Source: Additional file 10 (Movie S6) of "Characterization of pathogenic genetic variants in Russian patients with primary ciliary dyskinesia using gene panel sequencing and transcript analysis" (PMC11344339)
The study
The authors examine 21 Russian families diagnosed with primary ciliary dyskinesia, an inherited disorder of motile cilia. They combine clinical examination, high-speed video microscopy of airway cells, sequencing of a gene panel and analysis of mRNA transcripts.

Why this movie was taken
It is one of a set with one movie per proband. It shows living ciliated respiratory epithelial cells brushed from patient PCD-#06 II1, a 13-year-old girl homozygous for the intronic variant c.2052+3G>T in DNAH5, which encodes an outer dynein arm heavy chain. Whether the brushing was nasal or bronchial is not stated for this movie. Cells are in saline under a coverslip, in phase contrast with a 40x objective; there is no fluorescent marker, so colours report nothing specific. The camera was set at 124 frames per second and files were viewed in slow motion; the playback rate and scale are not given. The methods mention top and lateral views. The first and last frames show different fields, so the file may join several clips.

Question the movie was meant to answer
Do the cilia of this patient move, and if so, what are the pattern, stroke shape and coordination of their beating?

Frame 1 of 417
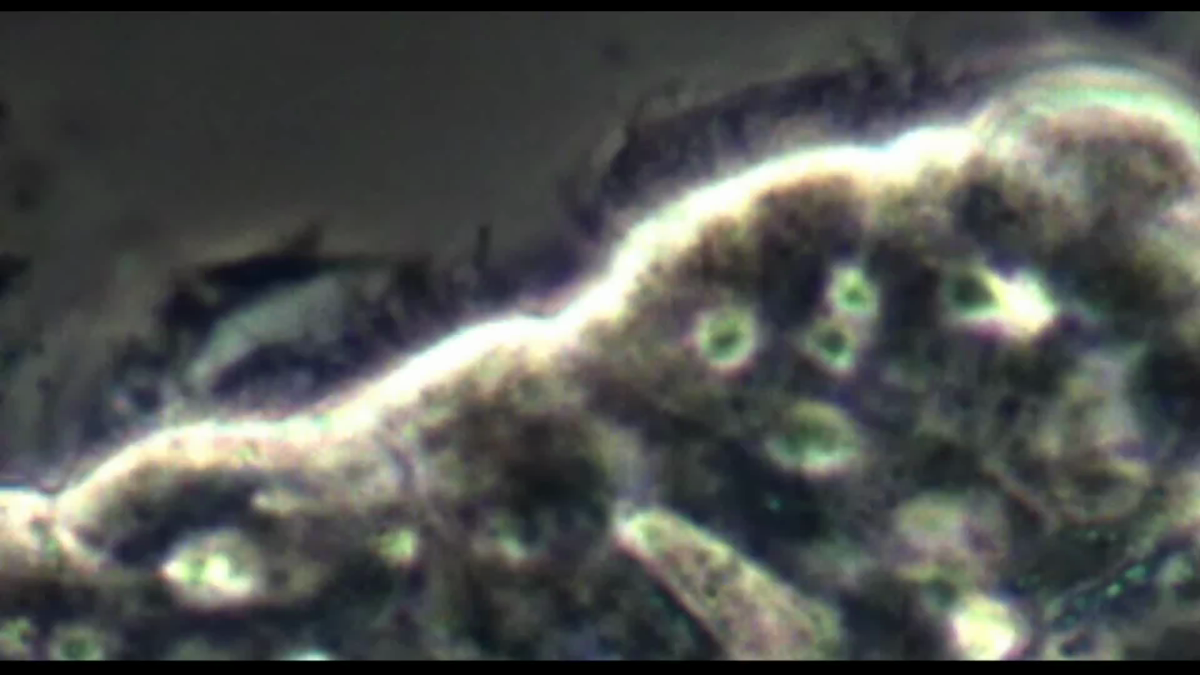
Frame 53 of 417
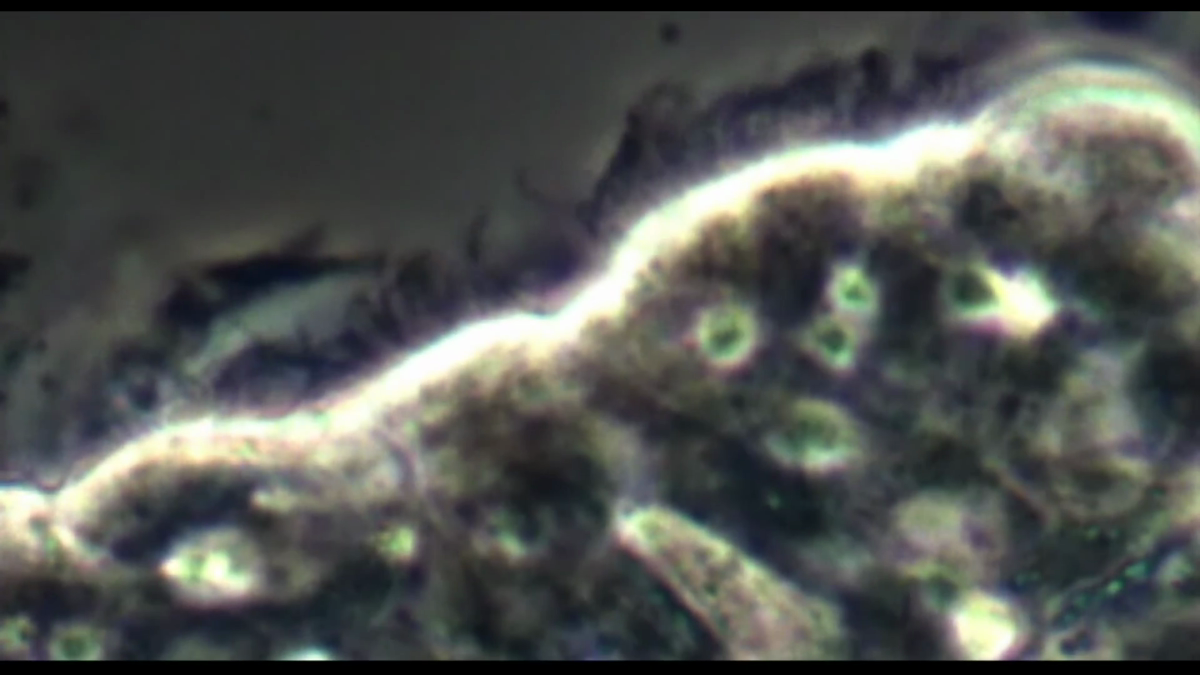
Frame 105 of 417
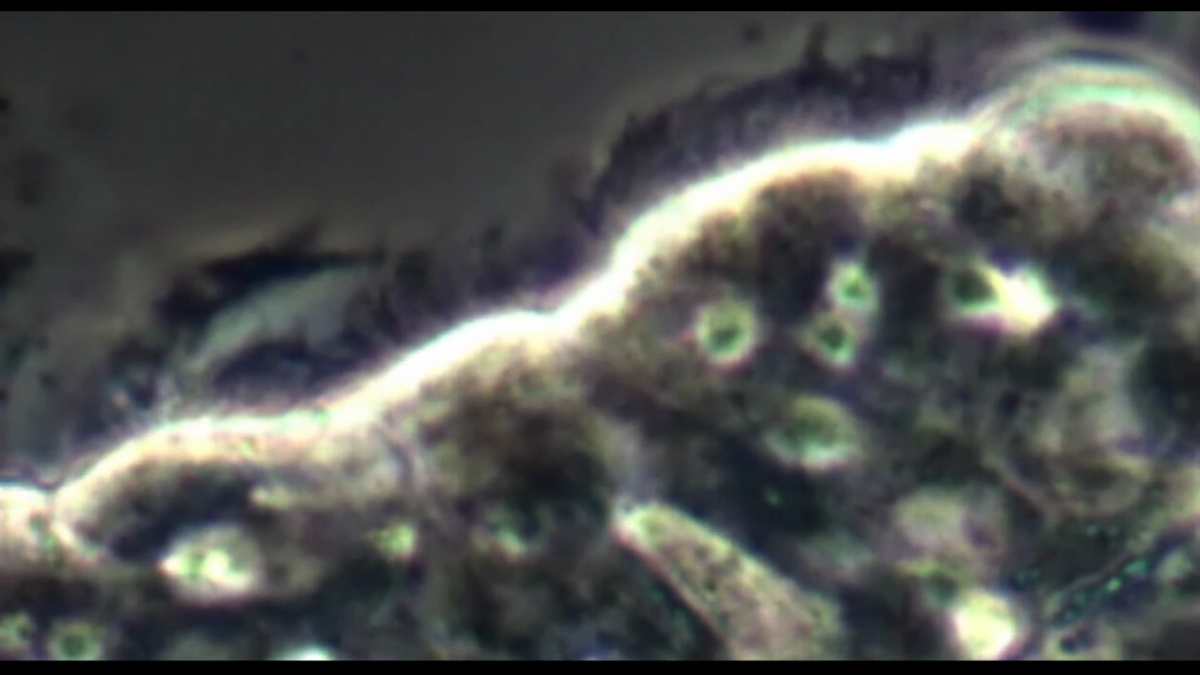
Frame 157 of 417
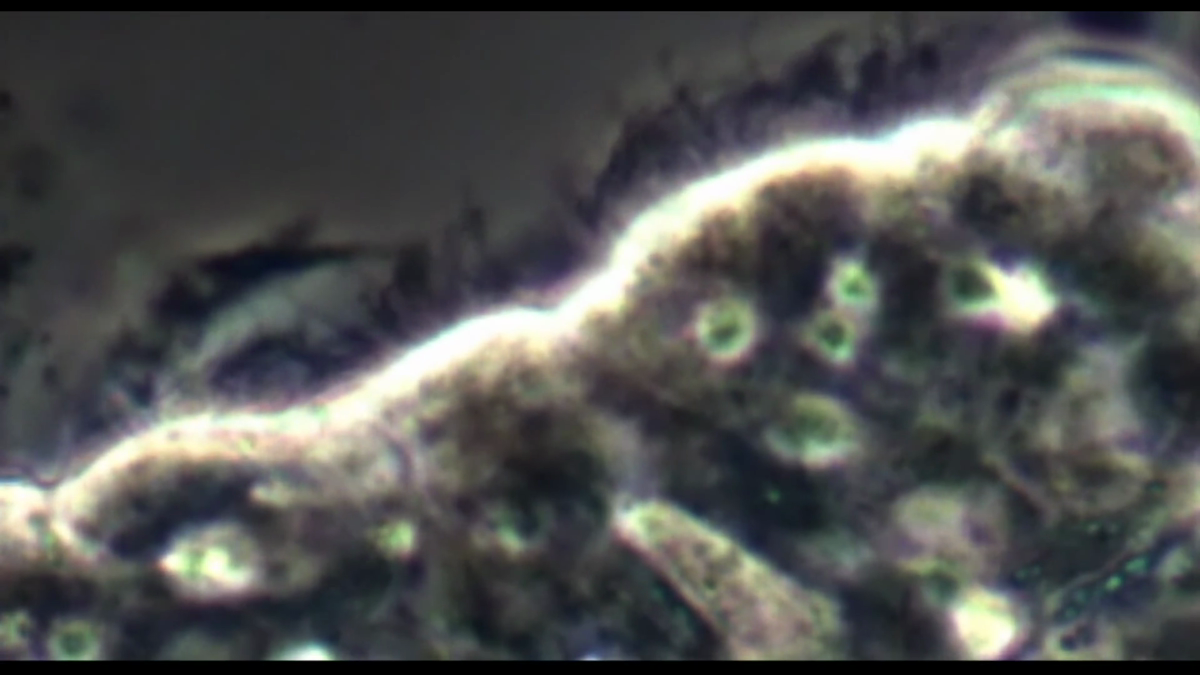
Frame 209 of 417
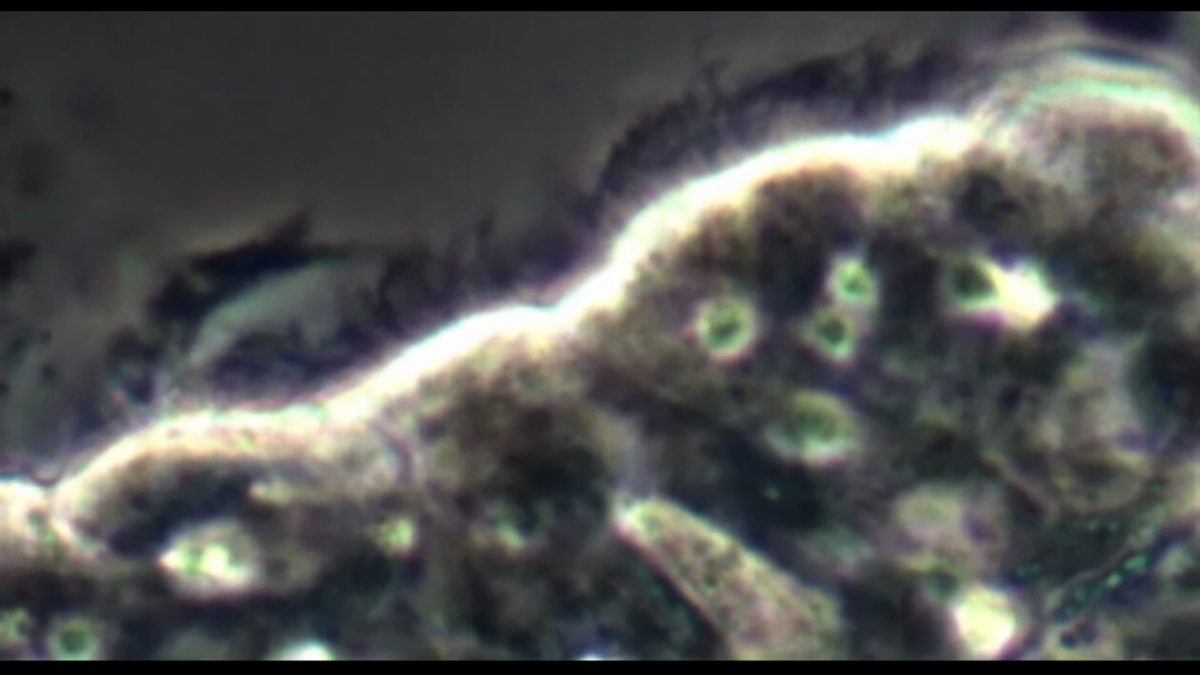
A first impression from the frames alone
Sustained beating despite a homozygous DNAH5 splice-region variant. Cilia in both pieces repeatedly bend and recover over still cell bodies. The cycle is about 16 frames beside the dome and about 30 in the tuft. DNAH5 truncations usually leave cilia immotile or flickering. If frames are unaltered camera frames at 124 per second, the dome-side rate of 7-8 per second approaches a normal value. A +3 splice-site change could leave some normal transcript and so some outer arms, a guess the movie cannot test. Inner arms alone are an alternative.

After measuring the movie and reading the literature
Patient's cilia beat, but unevenly and stiffly
In both filmed fields from one girl with two copies of a DNAH5 splice-region variant, airway cilia do beat, but unevenly and probably more slowly than the file suggests; the authors already describe this abnormal beating, and why the cilia move at all was not tested.

Do the cilia of this girl, homozygous for DNAH5 c.2052+3G>T, really beat, and does that point to leaky splicing? The second part cannot be tested here: neither her transcript nor her DNAH5 staining is shown. The first part is yes, in 2 of 2 fields. After drift is removed, motion sits mainly in the fringe and tuft. The cycle is 15.9 file frames beside the dome and 31.5 in most of the tuft, as the first reader said, and both repeat in each half of the clip.

Several measurements narrow the claim. The dome side is the fastest stretch; farther along the same fringe the cycle is 18.5 to about 31 frames, and some stretches do not repeat between halves. In piece 2 a cell-body region shares the tuft rhythm, so the bodies are not fully still. Neighbours in piece 1 keep phase only over short distances; in the tuft synchrony cannot be judged.

The file is also probably not one camera frame per file frame. In piece 1, 10 jumps of about 1.5-fold in the first 45 steps fall alternately five and four steps apart, without matching background change. That is what dropping about one frame in 5.5 would do, although this is inferred and codec effects remain possible in piece 2. On that reading 7.8 Hz becomes about 6.4 Hz and the tuft about 3.2 Hz. A near-normal rate is not established.

Other movies give mixed support to leakage. By the same measure this patient's fields read 8.2 and 5.4. Carrier #03 reads 10.0 and 6.4; #05, with a stop on the other allele, 6.5 and 2.4; #04 only 3.4 and 1.8. Double-truncation #02 reads 1.7 and immotile #10 1.1-1.3. So 2 of 3 other carriers move clearly, but #04 goes against it, there is no dose order, and fields were selected.

The source paper already reports chaotic rigid strokes with incomplete extension. Its RT-PCR used heterozygotes, whose normal band can come from the other allele; DNAH5 staining is shown for #03 and #04, not #06. It also describes rigid strokes in #02, who lacks DNAH5, so some motion does not require the protein.

Elsewhere, three DNAH5-deficient patients and a homozygous DNAH5 +4 deletion were immotile, while ODAD1 splice variants leave slow beating. Motion in a DNAH5 donor-site homozygote is thus somewhat unusual, but reported. I put residual inner-arm motion at 55%, leakage at 30%, other causes at 15%. RT-PCR across exons 13-15 in #06 herself would decide.

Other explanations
1. Leaky splicing of the +3 allele, about 30%. For: #05, whose other allele is a stop, moves clearly in 1 of 2 fields; DNAH5 signal near the base in #03 and #04. Against: #04, also a carrier and with an in-frame second allele, moves weakly in 2 of 2 fields; #03 moves as much as the homozygote; exon-14 skipping is out of frame; the second alleles of #03 and #04 can supply both the protein and the normal band. There is no clear dose order.
2. Modifier, sample selection or other cause, about 15%. Fields may have been chosen because they moved; fields of #05 differ 2.7-fold.
3. Motion as a playback, drift or compression artefact: rejected for the beating, under 3% (immotile #10 reads 1.1-1.3 by the same measure). Retiming of the file is likely and undermines the 7-8 Hz figure.
4. Passive movement: contributes in piece 2 (cell body and far dome share the rhythm) but does not explain individual cilia bending in checks.

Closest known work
Nearest: PMC11344339 (source, opened) reports dyskinetic beating in this patient from this movie. Left over: the uneven rates, the retiming warning, and that leakage is untested in the homozygote.
PMC13256310 (opened in passages): homozygous DNAH5 +4 donor deletion, mainly exon-78 skipping; same kind of variant, but cilia wholly immotile.
PMC12310455 (opened): three DNAH5-deficient patients, cilia reported immotile with data not shown.
PMC10651219 (opened in passages): ODAD1 splice variants with slow residual beating; partial function or leakage suggested. Different gene, and beating coordinated.
PMC11251106 (opened in passages): DNAH5 +5 variant gives two aberrant minigene products; no beating passage found.
The search for the exact variant gave only the source as a match.

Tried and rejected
Looped or repeated playback: among non-adjacent frames no near-identical pair was found beyond those next to a duplicate. Drift as the source of motion: rejected. Exact frame-for-frame 124 fps: doubtful because of the 4/5-frame double steps; movie #05's first part has a duplicate about every 7 frames, so files in this set were retimed, each differently. The double-step test was not run on the other movies, so I give no Hz for them. Long periods in #02 and #04 (45-50 frames) are near the slow edge of the analysed band and are not used. Stroke angle and length were not measured (no scale). Cross-movie SD is not a calibrated amplitude: contrast and focus differ. Two failed scripts were rerun. Two folders visible in the sandbox but not opened by me (other16, other17) were not used. No calls remained for more tests.

